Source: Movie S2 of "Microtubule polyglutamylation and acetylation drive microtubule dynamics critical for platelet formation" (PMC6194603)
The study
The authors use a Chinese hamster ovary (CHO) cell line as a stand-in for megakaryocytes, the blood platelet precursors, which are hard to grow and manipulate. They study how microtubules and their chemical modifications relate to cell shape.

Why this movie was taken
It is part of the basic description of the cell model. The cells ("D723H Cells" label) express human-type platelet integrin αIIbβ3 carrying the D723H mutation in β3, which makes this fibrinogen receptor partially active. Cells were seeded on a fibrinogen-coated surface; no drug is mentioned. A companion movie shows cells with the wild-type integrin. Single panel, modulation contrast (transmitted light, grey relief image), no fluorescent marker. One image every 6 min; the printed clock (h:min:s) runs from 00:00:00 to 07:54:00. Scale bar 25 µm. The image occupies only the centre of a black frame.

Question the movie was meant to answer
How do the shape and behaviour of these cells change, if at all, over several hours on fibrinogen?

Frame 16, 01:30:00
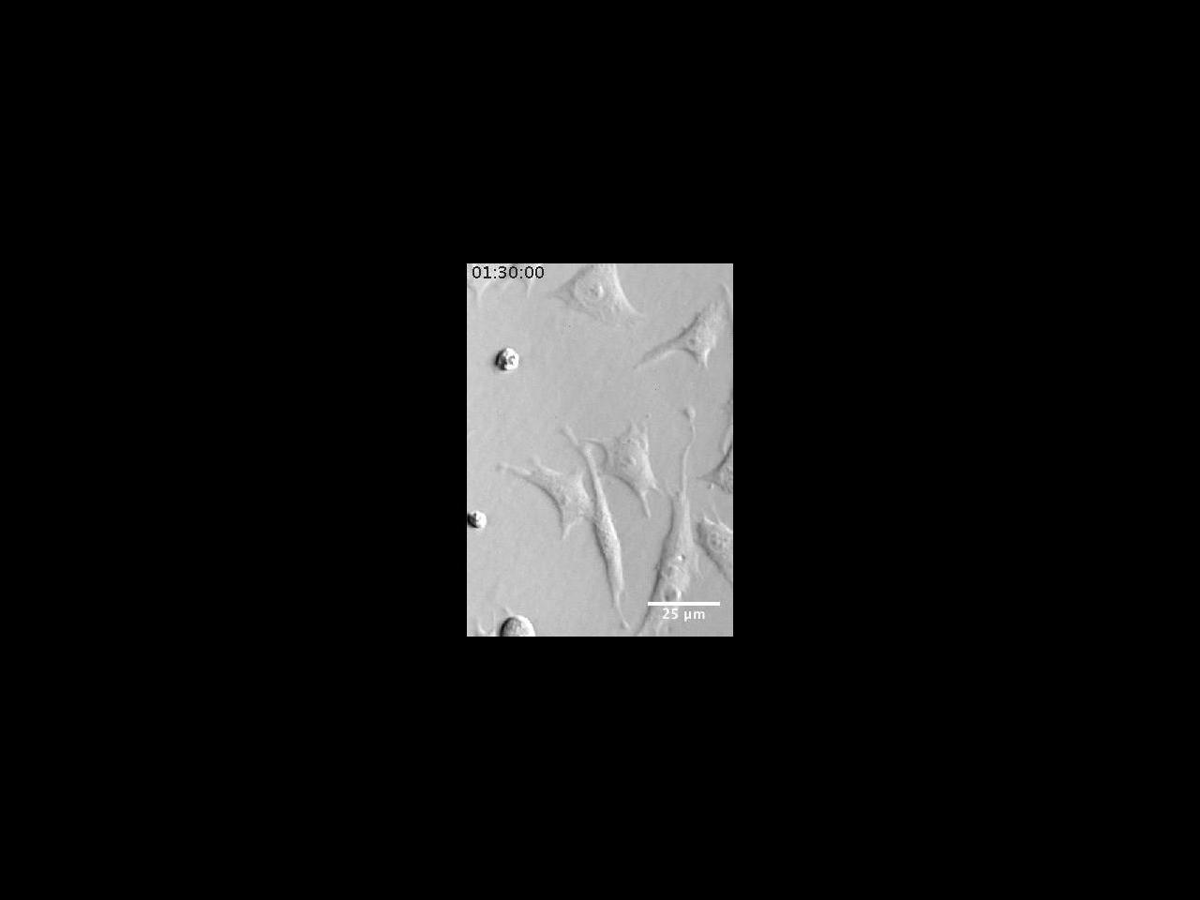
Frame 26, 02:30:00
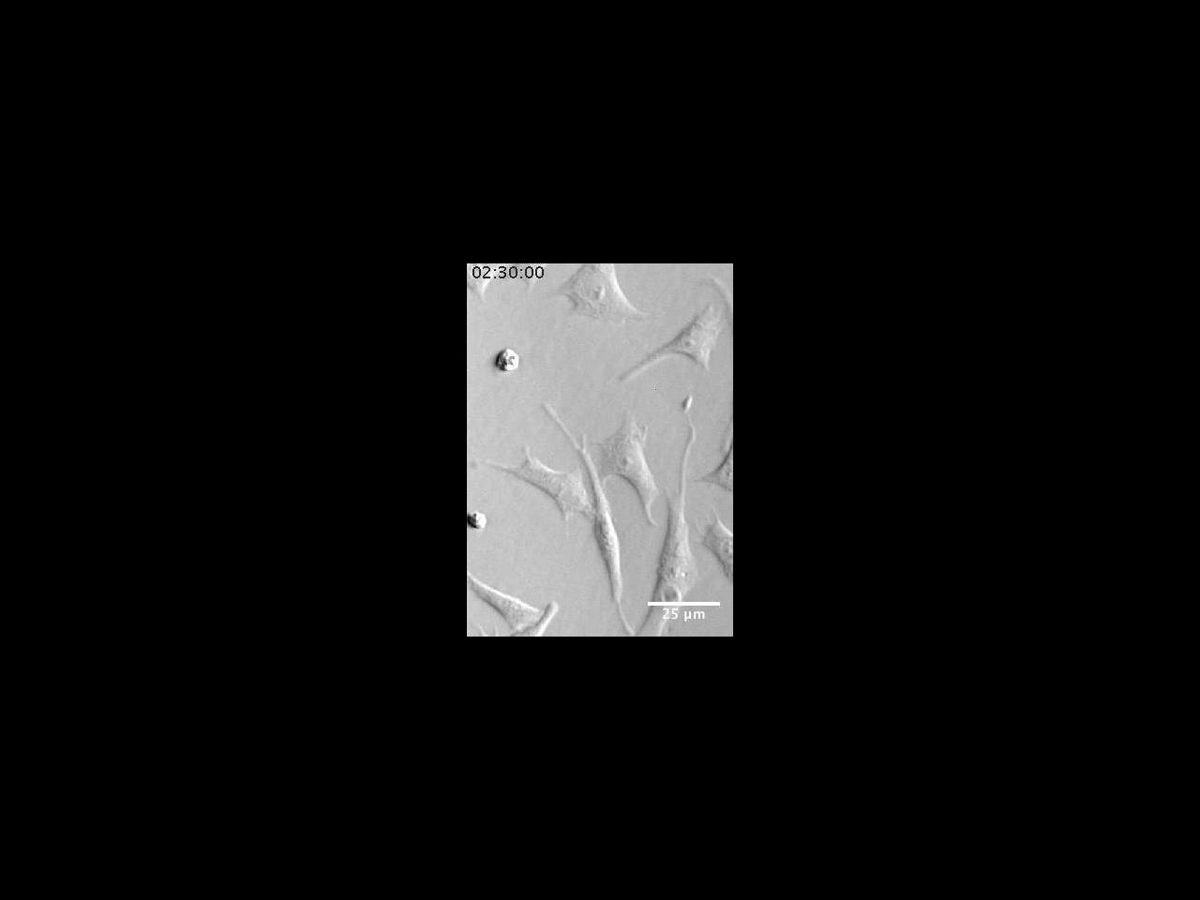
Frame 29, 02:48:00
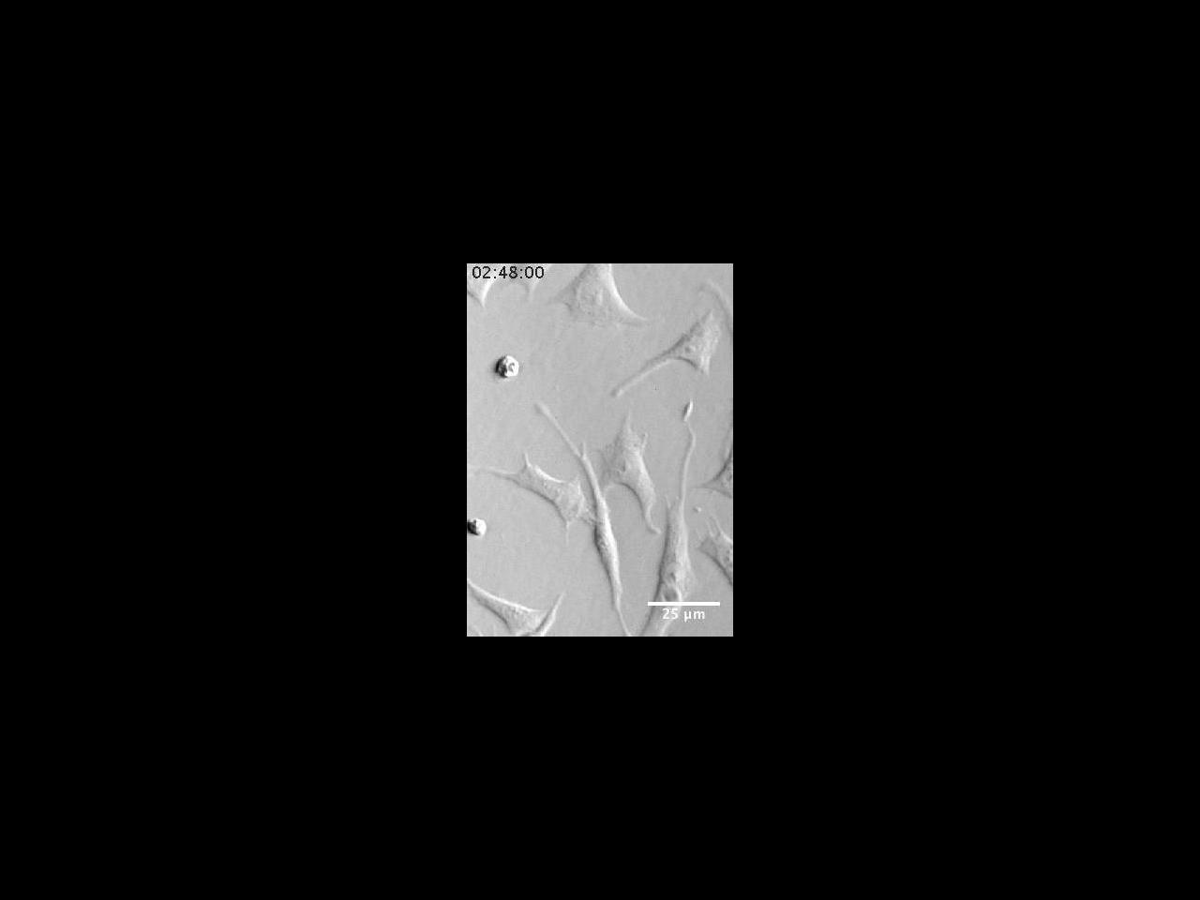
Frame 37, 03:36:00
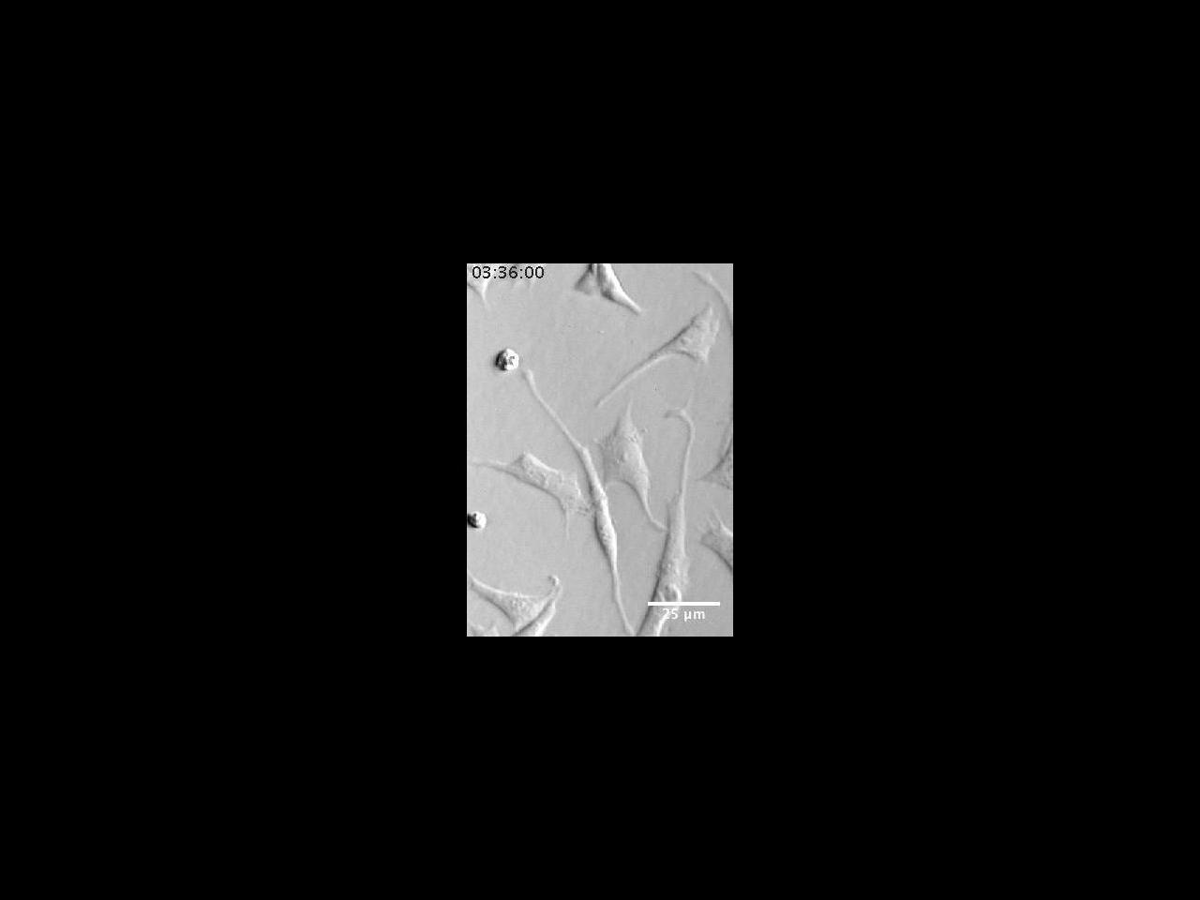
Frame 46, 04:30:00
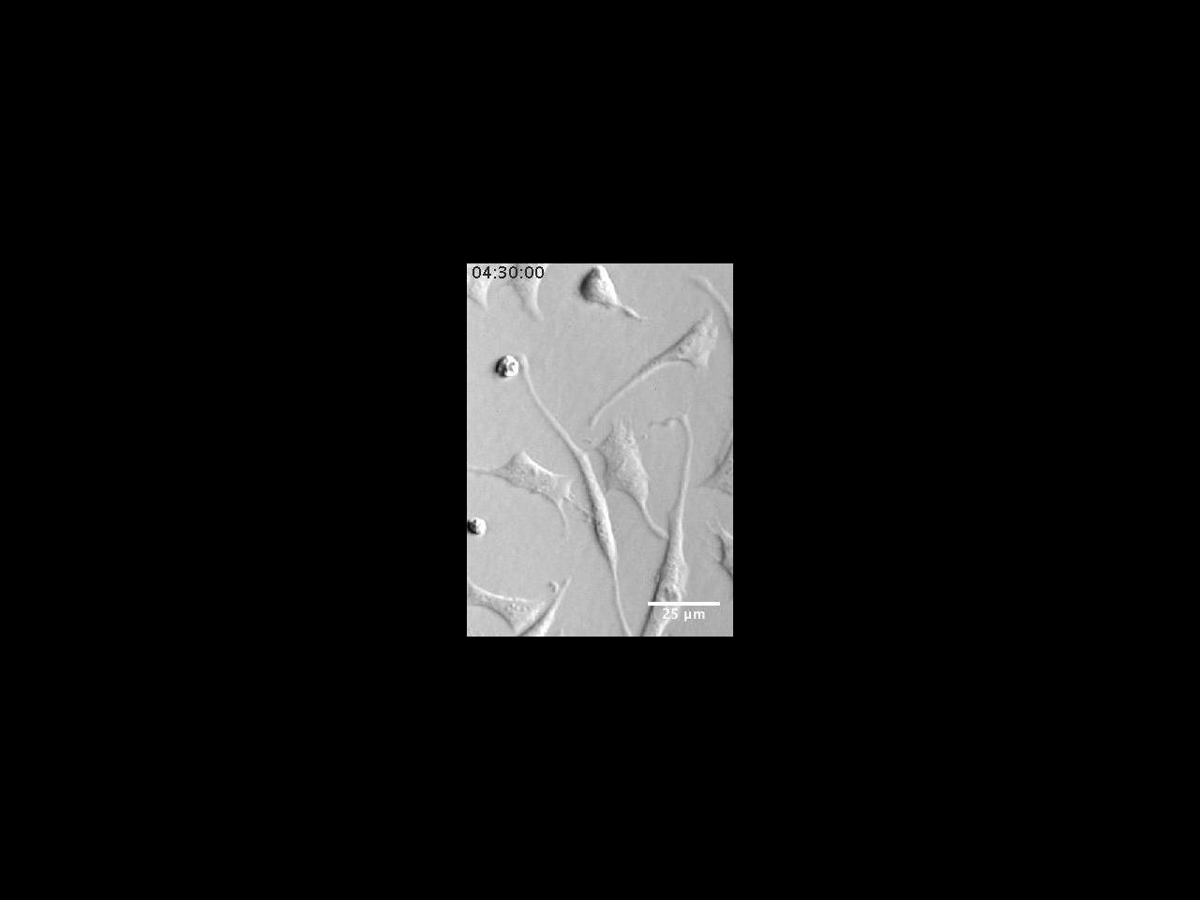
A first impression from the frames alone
The shaft is wavy while its tip is a compact bulb and straightens after a new branch spreads. Seen: from about 01:30 to 02:48 the shaft has an S-bend or kink just below its narrow neck, while the tip is compact and nearly stationary. After the side branch forms (about 03:24–03:36) and a new branch grows on (after 04:36), the same shaft becomes almost straight. Inference: a process pulled taut by its tip should not be wavy. The bend fits slack or compression, such as length pushed out against an anchored tip, and the later straightness fits tip traction. The shaft may therefore switch from pushed to pulled, a clue to the force question the notes leave open. Established: megakaryocyte proplatelets bend before branching. Alternative: side attachments to the coat could hold the bend.

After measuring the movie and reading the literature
Bend forms during tip advance, then fades
In one thin extension of one platelet-model cell, a small bend appears while the tip is moving forward and mostly fades before a side branch starts, which does not fit a switch from pushed to pulled when the cell branches.

Two things came out against my first reading and are stated first. The later shaft does not lie exactly where the tip passed: at the kink it ends up 0.6-0.8 µm to the right of its first-passage position. And the thickening of the neck does not keep time with the straightening: the thick front moves fastest in frames 19-24, the shaft straightens fastest in 29-34. I have lowered both claims.

What is seen, in 1 of 1 process: the shaft has a small bend. After correcting image jitter, its contour exceeds its end-to-end distance by 3.3% at frames 16-20, 2.6% at 21-28, 1.0% at 34 and about 0.3% at the end; six trace settings agree on the decline, not on the size. The excess is below 1 µm. A nearly straight process of a second cell reads 0.4-0.9% in most frames used, with exceptions up to 1.9%.

The timing does not fit a push against an anchored tip followed by a pull after branching. The bend forms while the tip advances about 9 µm in 36 minutes. Once the tip stops, about frame 21, the bend shrinks instead of growing. Most of it is lost by frame 34, before the side bud at 35-36 and the new branch near 48. A small rebound at 34-36 goes against a smooth decline. After branching the shaft is still bowed by 2.8-3.6 px and nears straightness only around frame 68.

The best account, at about 45%, is that the bend forms during advance, partly from the bulb's lean and partly from a sideways shift of the fresh thin neck, then relaxes slowly. The shift leaves room for compression during advance (about 25%), so the pushing idea is not excluded; only its link to an anchored tip and to branching is. Attachment, stiffness and force are untested and cannot be read from this movie.

In Movie S3 one kinked shaft trails an advancing bulb, by eye only; the wild-type movie has no such shaft. A second turn of the same process was too small to count.

Figures 1-6, S1, S3 and S4 were viewed. Fixed cells there show curved or wavy thin shafts, so curvature is ordinary in this model; no panel plots it over time. The nearest opened paper shows axons straightening under raised tension. What remains new is the timing in one process, of low interest.

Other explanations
1. Compression or slack DURING tip advance (neck pushed out faster than the tip moves): about 25%. For: the sideways shift of the fresh neck at y 436-444 and the excess peak at frames 17-18. Against: a passive drift of a thin, unattached neck would look the same; no force readout.

2. The reader's version, pushed against an anchored tip and pulled after branching: about 7%. For: bend present with a compact bulb, overall decline. Against: excess falls while the tip is stationary, and most loss precedes the branch.

3. Gradual tension throughout, no switch: about 15%. For: overall decline and leftward drift of the kink. Against: bend arose during advance; rebound at 34-36.

4. Trace or relief artefact: about 8%. The ridge is a bright edge, not a true centreline, and the neck is near the contrast limit in frames 16-19; a relief offset of 1-2 px could inflate the shift. Against: six settings agree on the trend and the bend is plain by eye.

Jitter is excluded: rigid and corrected.

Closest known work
Nearest opened: PMC5478281, axon paths become straighter (end-to-end over path length) when tension is raised. Same: the measure and a straightening process. Different: neurons, imposed tension, path length grew 4-10%. Left as new here: only the timing in one proplatelet-like process.

PMC6194603 (source, opened): same movie; bend not measured.

PMC7589885 (opened): same cells; sliding described as a pushing force, citing others; number and length of extensions; no straightness result in the passages read.

PMC4532915 (opened): axons as tension-generated networks; loss of tension made a growth cone bifurcate; no proplatelets.

PMC4739764 (opened): microtubules push early neurite tips; no buckling result in the passages read.

PMC6211653 (opened): in vivo protrusions differ from sliding-driven proplatelets.

PMC4311231 (could not be opened): sliding in proplatelet elongation, known here only through citations.

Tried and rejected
Tip-path test: failed at the kink, so the first version's 70% for a recorded path was lowered.

Thickening as cause of straightening: not supported by timing; front threshold-dependent.

Second turn of the same process (y 386-420): excess 0.7% at frame 50, 1.7% at 58, 0.2% at 70, then 3.1% at 76 with a swelling in the span. It bends and relaxes by eye, but amplitude is only 1-2 px, so it is not counted as a repeat.

Movie S3 automatic trace: noisy (0.4-2%), failed at frames 56, 58, 59; not used. Second-cell control: usable except frames 22 and 61-64, where it reads 1.2-1.9%. Whole-field registration was pulled by the overlay; debris used instead. Body vacuole movement seen, not tracked. Ten searches of titles and abstracts found no report of this sequence.

Not possible here: laser cutting, tubulin imaging, adhesion imaging.

